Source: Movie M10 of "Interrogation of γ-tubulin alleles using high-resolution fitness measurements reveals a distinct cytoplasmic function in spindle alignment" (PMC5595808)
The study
The authors compare budding yeast (Saccharomyces cerevisiae) carrying mutations at γ-tubulin residues that are phosphorylated at spindle pole bodies (SPBs), using genetic interaction screens and live imaging of the spindle. One mutation, Y362E, mimics constant phosphorylation.

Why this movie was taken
It is one of six movies (M10–M15) of representative metaphase cells, wild-type or γtub-Y362E, filmed to follow astral (cytoplasmic) microtubules. The caption does not give the genotype; from the order, M10 is probably wild-type, but this is unsure. Green is Venus-Tub1 (α-tubulin, microtubules); red is Spc42-Cerulean (SPBs). Metaphase spindles were defined as two SPBs 0.8–2 µm apart. Live spinning-disk confocal imaging at 25 °C, Z-stacks, probably shown as maximum projections; single panel. There are 61 time points, 5 s apart, over 5 min; the SPB channel was collected only every 10 s. No scale bar or clock is visible in the frames supplied.

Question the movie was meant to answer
How many astral microtubules does each spindle pole have, and how do they and the spindle behave over time?

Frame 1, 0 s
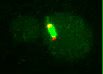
This budding yeast cell has built a short bipolar metaphase spindle and parked it in the mother beside the neck, but has not yet aligned it with the mother–bud axis. The larger compartment is probably the mother and the smaller, dimmer one its bud. Spc42-Cerulean marks a spindle pole body (SPB) at each end of a dense Venus-Tub1 bar, which contains the kinetochore and interpolar microtubules inside the closed nucleus.

Each SPB spans the nuclear envelope, and γ-tubulin complexes on both its faces nucleate microtubules: spindle microtubules inside, astral ones in the cytoplasm. In other work, astral microtubules grow and shrink at their plus ends while Kar9–myosin V guides them toward the bud and cortical dynein pulls on them, orienting the spindle before anaphase. The movie probes how many each pole carries and how they behave; Y362E might alter this, though this cell's genotype is unconfirmed.

Now the SPB nearer the neck bears one clear astral microtubule, a short, faint fibre running toward the nearby cortex rather than clearly into the bud. The other SPB has at most a faint stub on its bud-facing side. The fibre's dimness beside the spindle fits one or very few microtubules, against the spindle's bundle of many.

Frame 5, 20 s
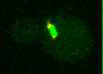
The astral microtubule at the neck-proximal SPB is shortening, most likely because its plus end has switched to depolymerising. The Venus-Tub1 fibre stays nearly full length for about 10 s, then shrinks to a stub roughly half as long by 20 s, with most of the loss at the end. Loss of GTP-tubulin from the plus end, perhaps helped by a depolymerising kinesin such as Kip3, would explain this, though neither is visible here. Tilting could also foreshorten the fibre in a projection.

The SPB is not drawn toward the cortex as the fibre shortens, and the spindle keeps its length and oblique angle. The shrinking end is therefore probably free, or too weakly attached to the cortex to pull the spindle. Steady spindle length fits continued metaphase.

The other SPB shows no lasting astral fibre; the faint stub suggested at 0 s does not persist, so it was short-lived or noise.

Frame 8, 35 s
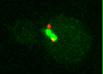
The spindle abruptly turns within the mother, bringing its neck-proximal pole closer to the mother–bud axis. This pole's astral microtubule keeps shortening and is almost gone by 30 s, while the spindle holds its angle. Between 30 and 35 s the Venus-Tub1 bar then swings, its neck-proximal end shifting far more than the other end.

The SPB has probably not detached: Spc42-Cerulean is collected only every 10 s, so at 35 s its signal is carried over from 30 s, showing where the pole was before the turn.

Such a fast, one-ended swing suggests a force on that pole, perhaps cortical dynein or Kar9–myosin V acting through a new astral microtubule. A very faint stub points toward the bud at 35 s, but is too near background to confirm this. Loss of the old microtubule may also have freed the pole to turn. The bar looks slightly shorter, which tilting could explain, so nothing suggests anaphase elongation.

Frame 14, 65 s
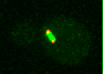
The spindle does not keep the alignment it gained: it holds the new angle until about 50 s, then rotates partway back by 55 s and stays there, again lying more across the mother–bud axis. The fresh Spc42-Cerulean images from 40 s place both SPBs at the ends of the Venus-Tub1 bar, confirming that the neck-proximal pole turned with its spindle and never detached.

Astral support is sparse but not absent. A very short, faint Venus-Tub1 stub points from the neck-proximal SPB toward the bud at 40–45 s, while the pole is still turned that way; by 60 s, with the spindle turned back, a clearer stub leans between the bud and the nearby cortex. This fits a short astral microtubule that touched the neck side briefly, then lost its hold or was replaced, although no contact is resolved. A lasting pull would have held the pole in place, so any force behind the swing was probably brief. The other SPB shows no clear fibre.

The poles come about a quarter closer between 40 and 50 s and recover only slightly by 60 s. This could be metaphase length fluctuation or tilting out of the projection plane; either way, anaphase elongation has not begun.

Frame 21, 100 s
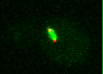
The spindle rocks about an oblique angle without settling onto the mother–bud axis, as if its poles feel only brief, unbalanced pushes and pulls. The Venus-Tub1 bar tips toward the axis at 70 s, swings back by 80 s, tips again through 90–95 s, then returns to a steep angle by 100 s. Spc42-Cerulean confirms a smaller turn: the bar's angle changes more than the line between the SPBs, partly because SPB positions are carried over at 75 and 95 s.

The neck-proximal SPB bears a short, faint stub at 80 s, directed toward the nearby cortex, which is no longer distinct at 90 s; a fainter hint appears at 100 s. This could be a dynamic astral microtubule making brief cortical contacts, but no fibre is seen reaching the cortex, so thermal or cytoplasmic motion could also rock the spindle. The other SPB shows no clear fibre.

Pole separation fluctuates without net elongation, consistent with continued metaphase.

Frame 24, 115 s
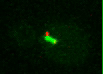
The spindle makes a second fast swing toward the mother–bud axis, much like the one at 35 s, again led by its neck-proximal pole. The Venus-Tub1 bar stays steep through 105 s and begins to tip by 110 s. It then turns roughly 30° more by 115 s, while the other end barely moves and acts as a pivot. Spc42-Cerulean, freshly imaged at 110 s, already places the leading SPB further budward, so the pole was moving by then. Its apparent separation from the bar at 115 s comes from the carried-over SPB image.

A pause followed by a fast, one-ended turn fits a brief pull on that pole better than steady drift, probably by dynein or Kar9–myosin V through an astral microtubule. However, no distinct fibre is visible at either pole, only faint haze budward of the leading end, so the puller is inferred and passive rotation remains possible. The spindle does not lengthen, so metaphase continues.

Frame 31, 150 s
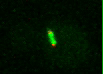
The spindle again loses the alignment it had just gained, so the second swing, like the first, did not lead to lasting capture toward the bud. The Venus-Tub1 bar slips back slightly through 125 s, turns sharply across the mother–bud axis by 130 s, pauses, and is steeper still at 150 s. Fresh Spc42-Cerulean images at 120 and 130 s place both SPBs at the bar's ends and show the neck-proximal pole making the larger move, with the other pole shifting less. Astral force was therefore probably released or outweighed, although passive rotation could also contribute.

At 150 s the neck-proximal SPB has a short, faint stub pointing toward the nearby cortex, possibly a new astral microtubule. It appears too late to explain the fast turn. The other SPB still shows no clear fibre.

Pole separation is perhaps a tenth greater than at 120 s, which tilting or metaphase fluctuation could explain; there is no sustained anaphase elongation.

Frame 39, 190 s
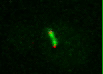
The neck-proximal SPB now grows its clearest astral microtubule since the start of the movie. The short stub of 150–165 s extends by 175 s into a faint fibre, roughly half the spindle's length, pointing toward the nearby mother cortex. Only 5 s later, at 180 s, no fibre points there and a shorter wisp leans budward instead; it persists at 185 s and is a blunt haze at 190 s. The microtubule may have pivoted about its SPB, as astral microtubules do in other work (PMC3983083), or one may have been lost as another formed; tilt could also hide its length.

The spindle barely turns during growth, so the fibre does not visibly push it. A slight budward tip as the wisp leans that way, most evident at 185 s, is mostly undone by 190–195 s, so any pull was weak. The other SPB still shows no clear fibre.

The poles move apart to a maximum at 180 s, about half again their spacing at 90 s, then fall slightly back by 190 s. Meanwhile Venus-Tub1 thins at mid-spindle, by more than bleaching explains, leaving a dense lobe near each pole. Two separating kinetochore-microtubule clusters joined by fewer interpolar microtubules would look like this; earlier clipping of the brightest signal may have hidden some of the pattern. The lengthening may be a metaphase spindle stretching or swinging flat into the image plane; it does not continue as anaphase elongation would.

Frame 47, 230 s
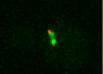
The spindle holds its metaphase length while rocking again, and the neck-proximal SPB loses what little astral support it had. A faint Venus-Tub1 wisp still leans budward from this pole at 195–205 s, but fades by 210–215 s and no distinct fibre remains at 230 s. It probably depolymerised, though tilt or bleaching could hide a single microtubule.

The spindle tips slightly budward through 210–215 s, then turns back by 225 s and lies more steeply across the mother–bud axis at 230 s. Fresh Spc42-Cerulean images at 210 and 230 s confirm this modest reversal. It follows the wisp's fading, as if a weak budward pull were lost, but passive rocking is equally plausible.

By 230 s Venus-Tub1 forms a compact mass near the neck-distal pole and is weaker toward the other. The kinetochore microtubules there may be more tightly clustered, or that half may lie differently in depth. Steady SPB separation suggests that opposing spindle forces remain balanced, without anaphase elongation.

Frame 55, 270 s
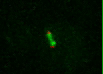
The spindle stays in a steady metaphase, its two half-spindles held in balance, and makes no clear progress toward alignment. Spc42-Cerulean shows the SPBs almost as far apart at 270 s as at 230 s, and the spindle stays steep across the mother–bud axis. The Venus-Tub1 bar tips slightly budward between 265 and 270 s, but the line between the SPBs does not turn with it, so this is not firm evidence of a new pull.

Within the spindle, the dense tubulin near the neck-distal pole persists to 240 s, spreads more evenly along the bar by 245 s, and partly returns by 270 s. The asymmetry at 230 s was therefore transient. Kinetochore microtubules may be changing length or clustering as their plus ends grow and shrink, though small tilts in depth could look the same.

The neck-proximal SPB probably regrows a short astral microtubule: a faint stub points toward the nearby mother cortex at 245 s and is clearest at 260 s, then shrinks to weak haze by 265 s. It is close to the noise, and the spindle does not turn with it, so it shows no sign of pulling. The other SPB carries none. With such short, brief astral contacts, the spindle would be expected to stay misaligned, although single dim microtubules could be missed.

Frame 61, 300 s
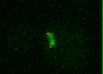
The spindle ends the movie still in metaphase and still lying steeply across the mother–bud axis, with no lasting astral pull to orient it. It rocks only slightly, steepening by 285 s, tipping back by 290 s and steepening again by 300 s. The Spc42-Cerulean poles finish perhaps a tenth closer than at 270 s, within the earlier fluctuations and opposite to anaphase elongation. Both SPBs sit slightly to one side of the bar at 300 s, more likely from movement between channel exposures or imperfect registration than from detachment.

A very faint Venus-Tub1 wisp leans budward from the neck-proximal SPB at 280–285 s, is weaker but perhaps still traceable at 290–295 s, and is gone by 300 s: probably another short-lived astral microtubule. The other SPB again shows none. Tubulin gathers toward both poles at 280 s, then evens out, so the half-spindles probably keep remodelling at roughly steady length.

Over five minutes, this cell shows at most one clear astral microtubule at a time, always at the neck-proximal pole. Bleaching could hide others, and this one cell cannot reveal its genotype.

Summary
In budding yeast, SPBs nucleate spindle microtubules inside the nucleus and astral microtubules in the cytoplasm; in other work, Kar9–myosin V guides the astral ones toward the bud and cortical dynein pulls on them, mainly from anaphase onset (PMC6754230). Here, a short metaphase spindle stays in the probable mother, near the neck, and never settles into alignment. The neck-proximal SPB starts with one clear astral microtubule, which shortens after about 10 s and is almost gone by 30 s. The spindle swings toward the mother–bud axis at 35 s and partly back by 55 s, rocks, swings again at 110–115 s to within about 15° of the axis, and is steep again by 130–150 s. A second astral fibre grows by 175 s; by 180 s a shorter wisp leans budward instead, and it fades by 210–215 s. Brief cortical pulls could drive the swings, but no attached fibre is seen and passive rotation is not excluded. The poles draw about a quarter closer between 40 and 50 s, move apart by about half between 90 and 180 s, then level off, so anaphase elongation does not begin. The spindle ends steeply oblique at 300 s.

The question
The movie answers this partly. The neck-proximal SPB carries none or one distinct astral microtubule at a time: clearest at 0–15 s, fainter near 175 s, with short or doubtful stubs and wisps at 40–60, 80, 150, 180–205, 245–260 and 280–295 s. The neck-distal SPB shows no lasting one. These fibres are short-lived, and none visibly reaches into the bud, whereas companion movie M11 shows astral fibres running from the neck-side pole to the bud despite similar fading. The spindle turns most sharply at 35, 115 and 130 s but keeps a metaphase length. Counts are minimum estimates, because Venus-Tub1 dims to about a third by 300 s and projection hides tilt and overlapping fibres. One cell of unconfirmed genotype cannot show what Y362E does.

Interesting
First, the same pole leads both fast budward swings (35 and 115 s) while the other moves little. Brief Kar9–myosin V or dynein pulls could do this, and a very short budward stub is visible at 40–45 s after the first swing; I am confident of the turns, but not of the force. Imaging Kar9 or dynein with brighter microtubules, or deleting *KAR9* or *DYN1*, would test it.

Second, only the neck-proximal SPB shows clear astral microtubules, and its Spc42-Cerulean is the stronger in most images, though not at 40, 80 or 150 s. It may be the older SPB, which in other work faces the bud in about 94% of cells, while the new pole nucleates few, short microtubules (PMC6754230). Confidence is moderate for the asymmetry and low for SPB age, since depth could alter brightness. A slow-maturing or photoconverted SPB tag would identify the older pole.

Third, the poles' slow separation from 90 to 180 s comes with mid-spindle thinning of Venus-Tub1 into two lobes, and the lobe near the neck-distal pole is then briefly the denser (225–240 s). Half-spindles may be drawing apart and remodelling their kinetochore microtubules within metaphase. Confidence is low, because tilt could mimic the length change and early signal was clipped; fast 3D imaging with a kinetochore marker would distinguish them.

